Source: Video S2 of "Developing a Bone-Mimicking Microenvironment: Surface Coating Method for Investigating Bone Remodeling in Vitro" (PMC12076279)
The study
The authors coat cell culture plastic with a thin layer (about 1 µm) of collagen type I and carbonated apatitic calcium phosphate (10× SBF collagen coating), grow human bone-forming cells (osteoblasts) and bone-resorbing cells (osteoclasts) on it, and develop an imaging assay for mineral formation and resorption.

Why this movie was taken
It is part of the assay development, with osteoclasts alone on the coating. The osteoclasts are derived from human bone marrow mononuclear cells using M-CSF and RANKL. The mineral coating was stained beforehand with Calcein Green (green), a calcium-binding dye; green reports mineral, and dark areas are places where the coating has been resorbed. The cells themselves are not labelled. Single fluorescence panel; Video S1 is the phase contrast version. Images were acquired every 20 min for 22 h at 37 °C and 5% CO2; the file holds more frames than this implies, so time per video frame is unsure. No clock or scale bar is visible in the frames supplied.

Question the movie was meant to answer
Does the fluorescent mineral coating change over time under osteoclasts, and if so where and how much?

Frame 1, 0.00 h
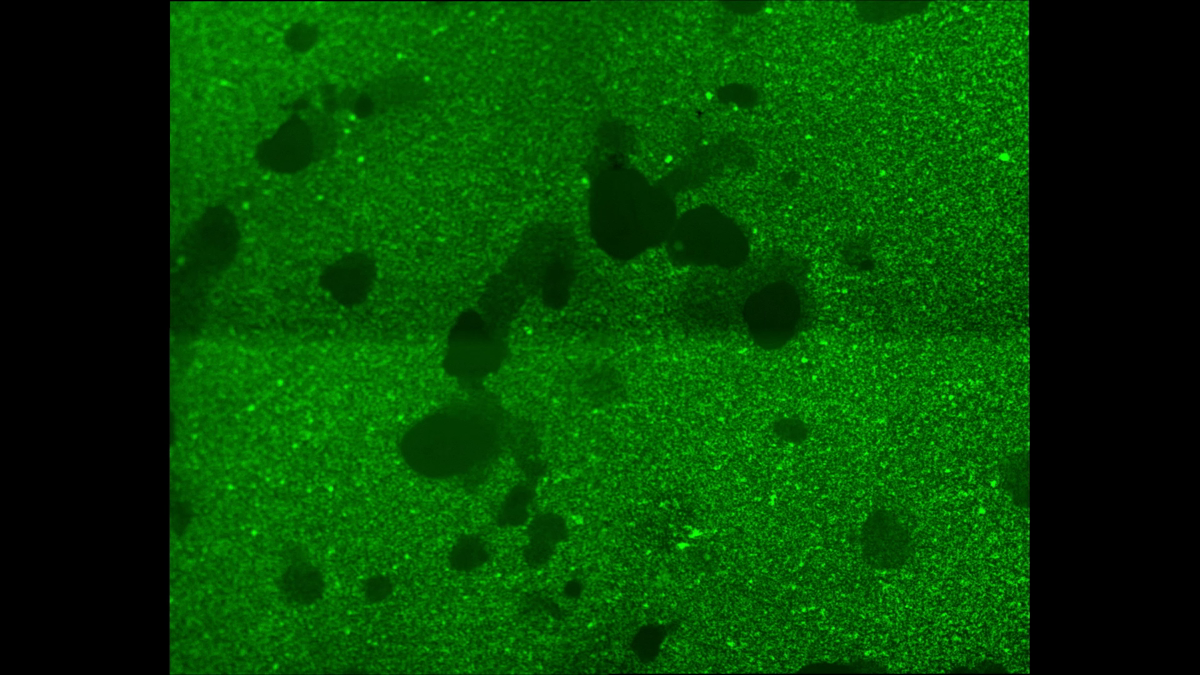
Human osteoclasts, large cells formed when M-CSF and RANKL drive marrow precursors to fuse, are sitting unlabelled on a thin collagen–apatite coating, so we see only what they do to its Calcein-stained mineral. In osteoclasts generally, a ring of actin podosomes seals the membrane to the mineral, and inside it a ruffled border pumps protons through V-ATPase, with chloride following through ClC-7. The acid dissolves apatite, and secreted cathepsin K digests the exposed collagen. The movie asks where and how fast this removes mineral.

Resorption is already well under way. Most of the coating is intact and finely granular, but scattered rounded patches have lost nearly all of their mineral signal. Their sharp margins fit dissolution confined within a sealing zone, and the larger, lobed ones probably come from merged or successive resorption sites. Fainter, elongated areas beside several pits keep some granular signal, suggesting shallow, partial removal, perhaps where a cell resorbed as it moved. Low pH can also dim calcein, so only loss that persists would confirm removal. The tile seam alters brightness within one pit, so depth cannot be compared across it. A single frame cannot show which pits are still active; growing edges will.

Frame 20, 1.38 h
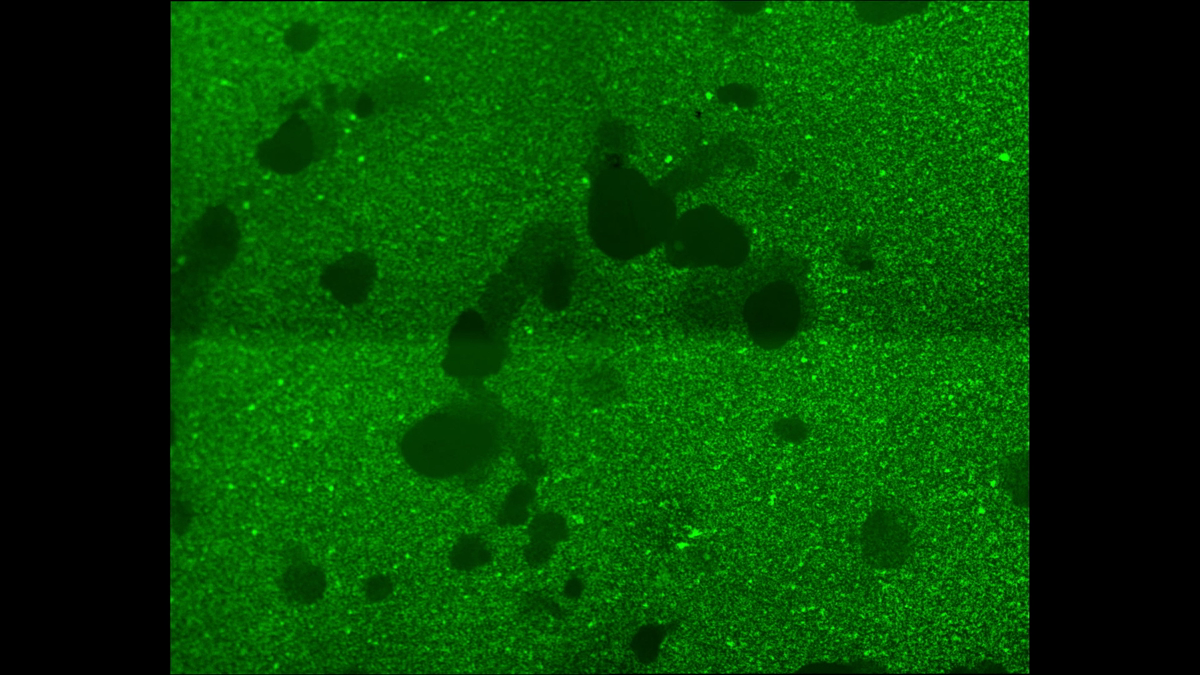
Osteoclasts at a few sites are still removing mineral, but slowly. The small pit beside the long shallow track lengthens at its lower end and gains roughly a tenth in cleared area. The mineral notch between the two central pits thins, and a bright island of undissolved mineral inside the smaller central pit fades. Together the central pits gain about 4%. The large oval pit and the seam-straddling pit hold their margins, so focus or drift does not explain the gains. No new pit opens, and the faint, partly resorbed areas keep their grain.

Most pits are quiet, probably because their osteoclasts have left, paused, or are holding an acid compartment over plastic that is already bare. The one-sided gains fit a cell pushing its seal onto adjacent mineral. In time-lapse on bone slices, osteoclasts can extend a finished pit to one side without taking the actin ring apart (PMC5482982). Stable dark pits fit mineral that is already gone and make brief acid dimming of calcein less likely.

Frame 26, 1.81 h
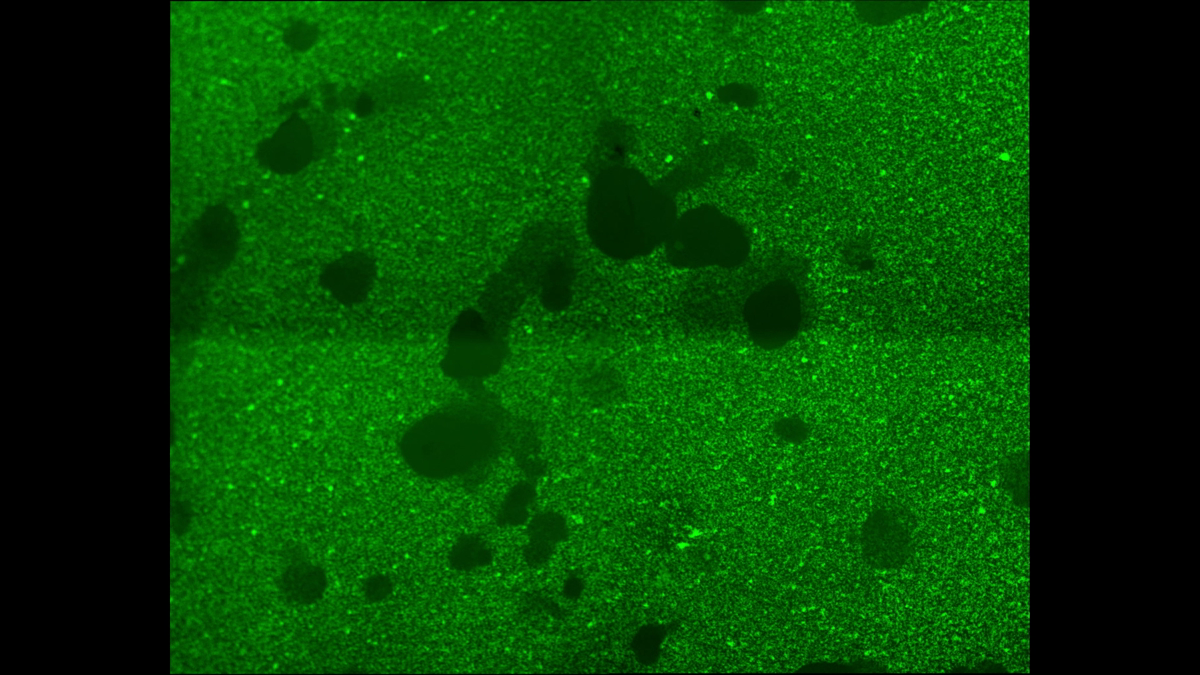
Osteoclasts advance a little further at the same few sites. The small pit beside the long shallow track keeps lengthening downward, and the island of mineral in the smaller central pit goes on fading. Most other pits hold their margins, and the shallow, partly resorbed tracks have not deepened.

Mineral also begins to thin in coating that was intact. Just above the small pit that lies below the upper left pit, a short, narrow strip dims by a little over a tenth. It is too faint to say whether a cell is dissolving mineral there or only shading it; a resorbing cell should leave a strip that lasts and spreads.

One small, very dark spot just above the largest pit shifts along the faint area there. A hole in mineral cannot move, so this is material over the coating and should not be counted as resorption. The paired phase contrast recording shows a rounded, refractile body at that place, probably a cell or its remains. The lack of grain recovery in the pits fits lasting mineral loss.

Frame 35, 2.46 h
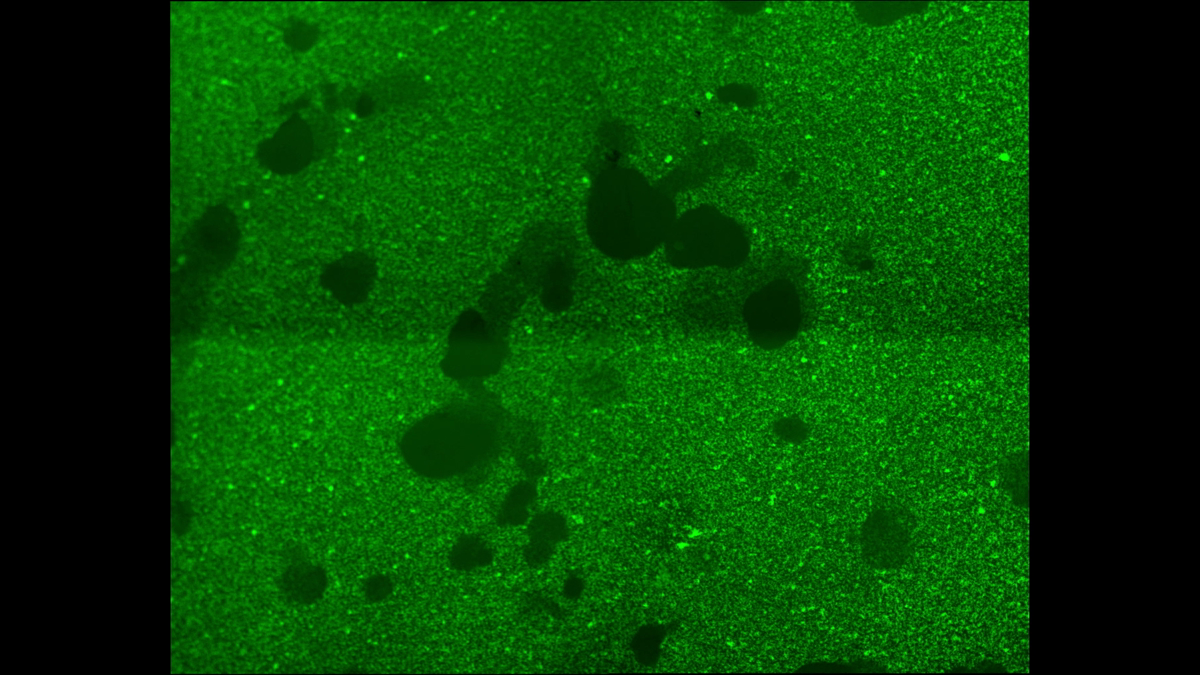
Osteoclast activity shows only as very small changes at sites already losing mineral, as expected when these two views are just one acquisition apart. The island of mineral inside the smaller central pit fades a little more, and the narrow dim strip above the small pit below the upper left pit persists and lengthens very slightly away from that pit. Elsewhere the pits keep their margins, the coating between them stays granular, and the long shallow tracks are no darker. The pit just above the large oval one shows no growth beyond the edge uncertainty.

A strip that persists and extends is harder to explain as passing shade, so local thinning of mineral under a moving cell becomes more likely, though still a guess.

The very dark spot above the largest pit shifts slightly and changes outline while the mineral margin beside it stays put. This again marks material lying over the coating and does not show that a cell is resorbing there. Stillness of the coating is not stillness of the cells, since cells can cross intact mineral without sealing to it.

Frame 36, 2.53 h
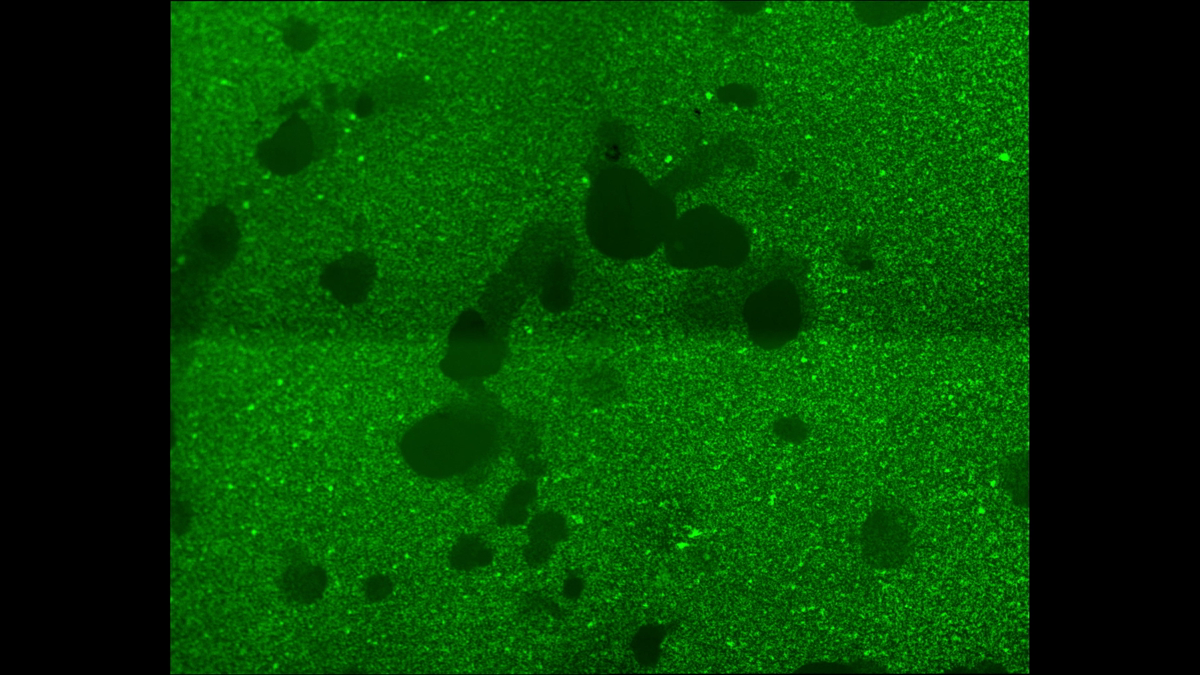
The osteoclasts clear almost no new mineral that can be resolved, as expected for a single acquisition step. That step is probably about 20 minutes, longer than the label implies, because the file repeats each acquired image; this is still short for margins that need hours to move visibly. The pits persist, the coating between them stays granular, and the long shallow tracks neither deepen nor regain grain. The island in the smaller central pit is now faint, and the narrow strip above the small pit below the upper left pit is still there.

The pit just above the large oval one keeps its margins on both sides, so it gives no support yet to the suspicion that it is growing.

The very dark spot above the largest pit changes from a compact clump to a broken ring, while the mineral around it stays put. That further supports mobile material over the coating, probably the rounded, refractile body that phase contrast shows there; its ring shape is not evidence of a sealing zone.

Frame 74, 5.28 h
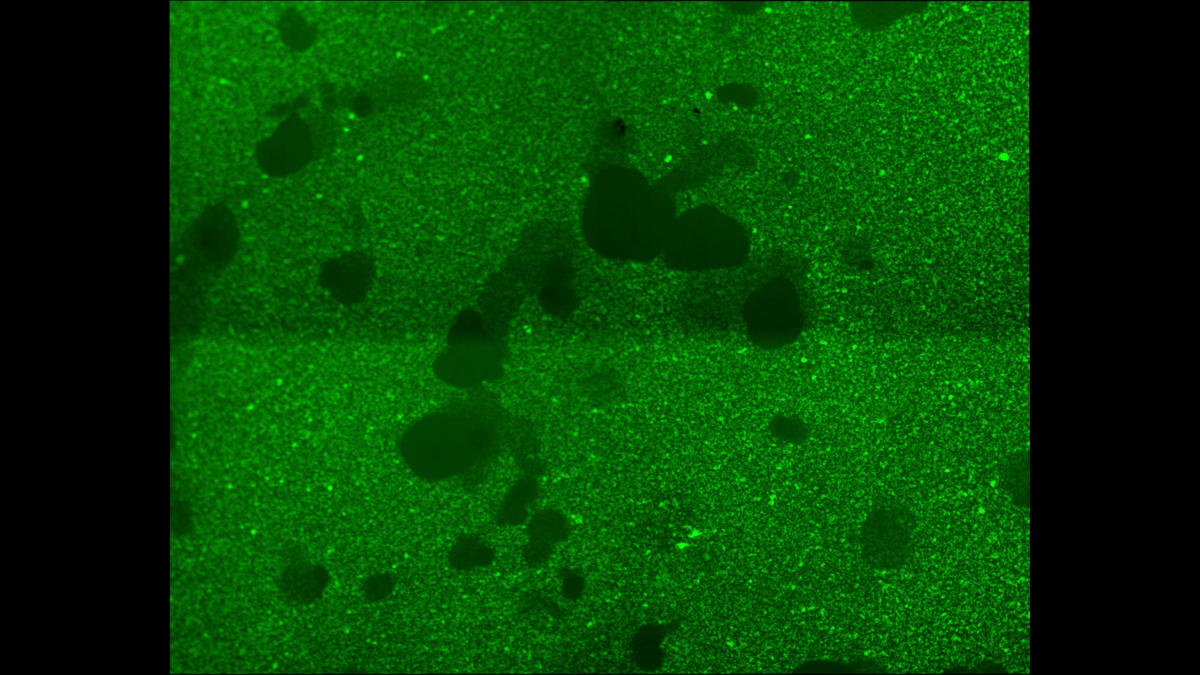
Several osteoclasts are now resorbing visibly, mainly by extending existing pits. The pit just above the large oval one advances outward and downward into intact coating, gaining about a seventh in cleared area below the seam. The small pit beside the long track gains almost a fifth at its lower end. The two central pits edge outward, the island of mineral inside the smaller one disappears, and the notch between them is nearly gone. At the upper edge of the field, two pits grow by over a third, and a pit at the lower edge by a fifth. Bright mineral grains and the large oval pit hold still, so drift does not explain this.

The slow, one-sided advance suggests osteoclasts keep sealed acid compartments against fresh mineral and shift them forward, as filmed on bone (PMC5482982). The narrow strip above the small pit below the upper left pit also lengthens steadily away from that pit. That fits a cell thinning mineral as it moves and argues against a scratch, though no cell is identified at its tip.

Many pits barely change. The very dark spot moves away from the largest pit without leaving a cleared trail.

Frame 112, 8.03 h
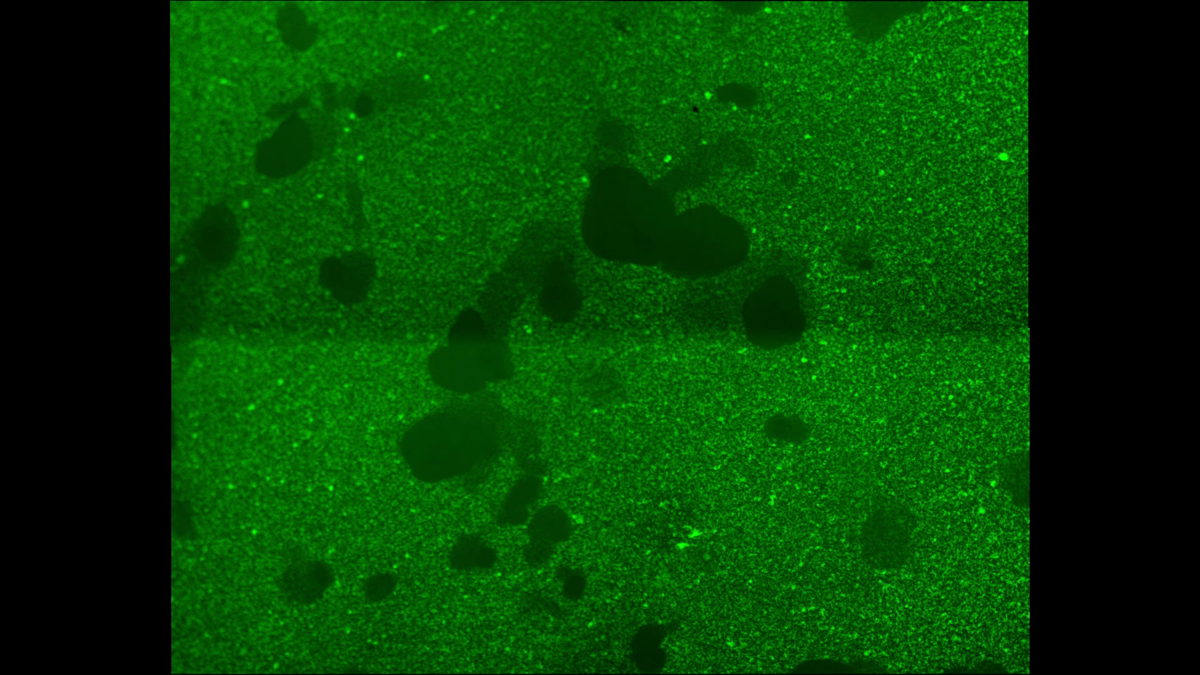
Osteoclasts extend many existing pits and also begin to thin coating that was intact. The pit just above the large oval one grows most near the centre, by almost a third below the seam, moving outward on both sides and downward. The small pit beside the long track becomes rounder and gains about a fifth. At the upper edge of the field two pits grow by about half. The largest pit merges broadly with its neighbour as the notch between their lower edges dissolves and the neighbour advances downward. One osteoclast spreading, or two meeting, would look the same here. The large oval pit stays still, so activity is local.

Two sites are not ordinary pit growth. The narrow strip above the small pit below the upper left pit doubles in length at a nearly steady pace, like a shallow trench left by a moving, resorbing cell. Beside the pale patch near the lower right, the coating starts to lose grain from about 7 h, fading over an area rather than from a sharp edge.

The very dark spot leaves the area above the largest pit early on, exposing a dim patch that keeps some grain, so the mineral beneath is only partly depleted.

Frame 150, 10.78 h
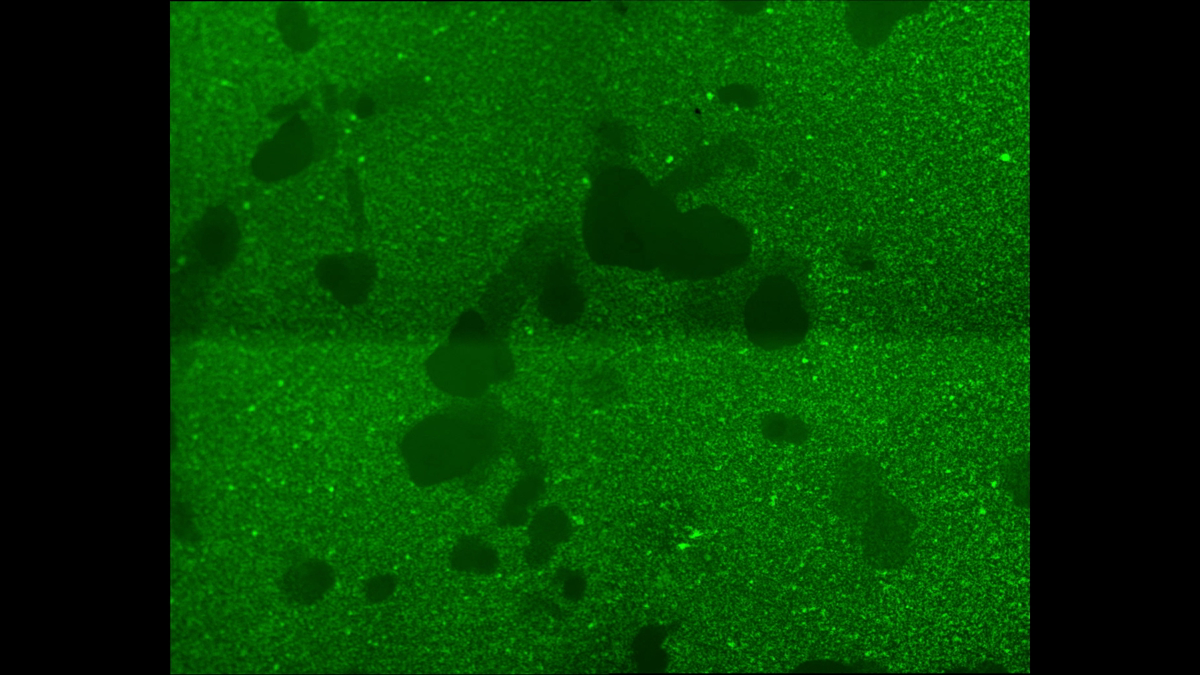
Osteoclasts are thinning fresh coating near the lower right. Beside the pale, partly depleted patch, a second area of similar size loses grain throughout the interval, from about 70% to 40% of that in untouched coating. Its signal fades gradually over the whole area, while the older patch does not change. One reading is that a cell sealed onto adjacent mineral and is dissolving it downward; shading or acid dimming of calcein could look similar, so persistence will tell.

The narrow strip above the small pit below the upper left pit reaches its full length at about 10 h and then stops. It advanced at a nearly even pace until then, which fits a shallow trench cut by a moving cell that has now paused or left.

The merged central pit is still active: its left lower corner pushes outward and the neighbour's lower edge creeps on, adding about 5% in area. A small oval pit above the lower right area extends a rounded lobe to one side, a pit at the upper edge grows by over a quarter, the upper left pit advances downward, and the pit above the large oval one creeps on. The large oval pit itself barely moves.

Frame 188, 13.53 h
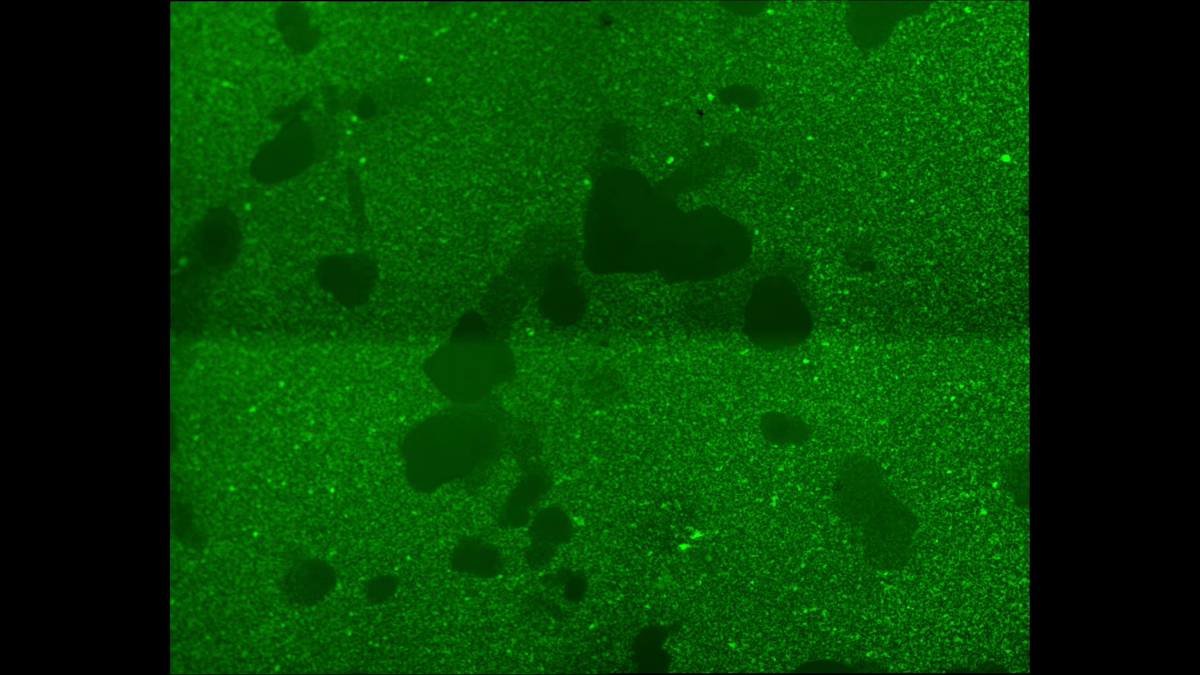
The osteoclast activity on fresh coating near the lower right goes on to remove most of the remaining grain. The newer patch falls from about 40% to 20% of the texture of untouched coating, and the strip joining it to the older pale patch clears in step, so the two form one area with a clearer margin. The older patch itself does not deepen. Continued loss over hours favours real dissolution over passing shade or acid dimming of calcein.

The left lower corner of the merged central pit advances steadily throughout the interval, probably because a cell there keeps its seal against fresh mineral. Phase contrast of the same field shows a domed, granular cell body near this corner, which fits that reading. The pit above the large oval one moves toward it and the mineral bridge between them loses grain. The large oval pit starts a small downward bulge, while its shallow inner area keeps its grain. Several smaller pits, including the one below the end of the narrow strip, also widen on one side.

A tiny dark spot appears over intact coating below the central pit. Phase contrast shows a compact dark body there, so it is overlying material, not a new pit.

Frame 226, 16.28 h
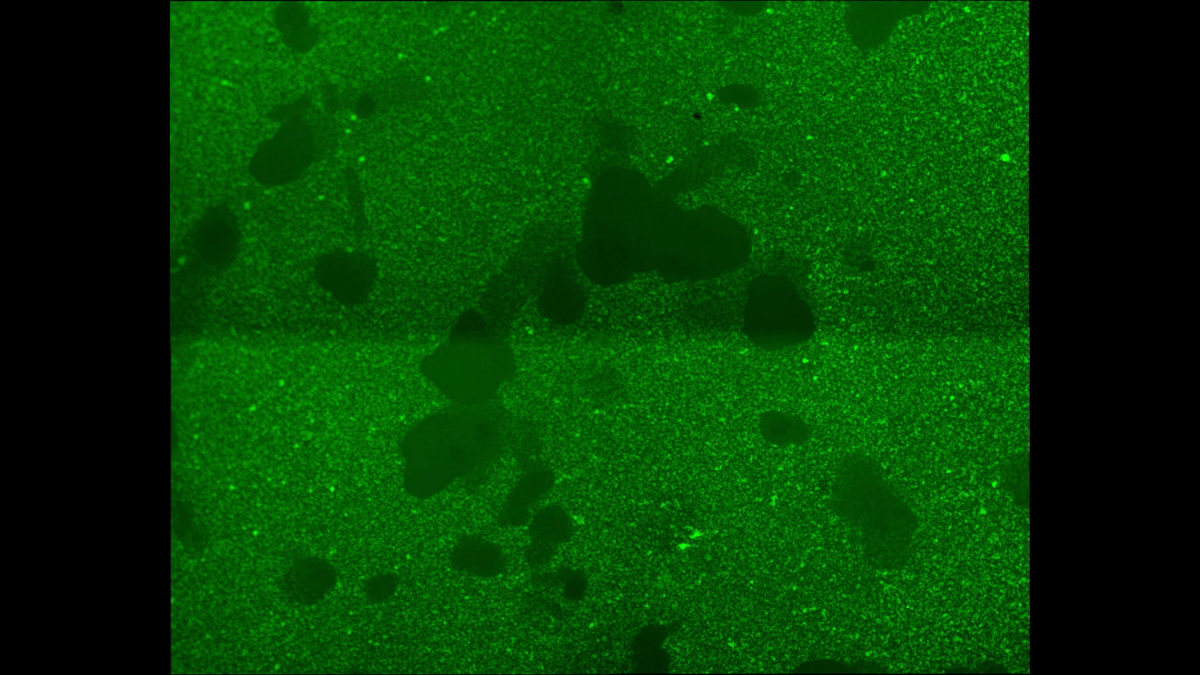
The osteoclast at the left lower corner of the merged central pit resorbs faster than before. A rounded lobe pushes down into intact coating at about twice its earlier rate, most quickly between about 14 and 16 h, and then slows near the end. The rest of that pit's margin hardly moves, so acid secretion is probably focused at one edge. Phase contrast shows a domed cell body inside this lobe while it grows, which supports an osteoclast as the cause.

Near the lower right, the core of the newer patch and the strip joining it to the older one lose their last grain and now look as smooth as cleared pit floors, so this fresh coating was fully dissolved there, not just thinned. The lower part, which is the older pale patch, keeps some grain.

The lower lobe of the large oval pit creeps further, with a pickup toward the end. The pit above it extends on its outer side, and the bridge between them survives but is thinner. The seam-straddling pit begins to widen outward, and the small pit below the narrow strip gains a rounded bulge. The tiny dark spot below the central pit darkens, then vanishes by 16.28 h, as overlying material would.

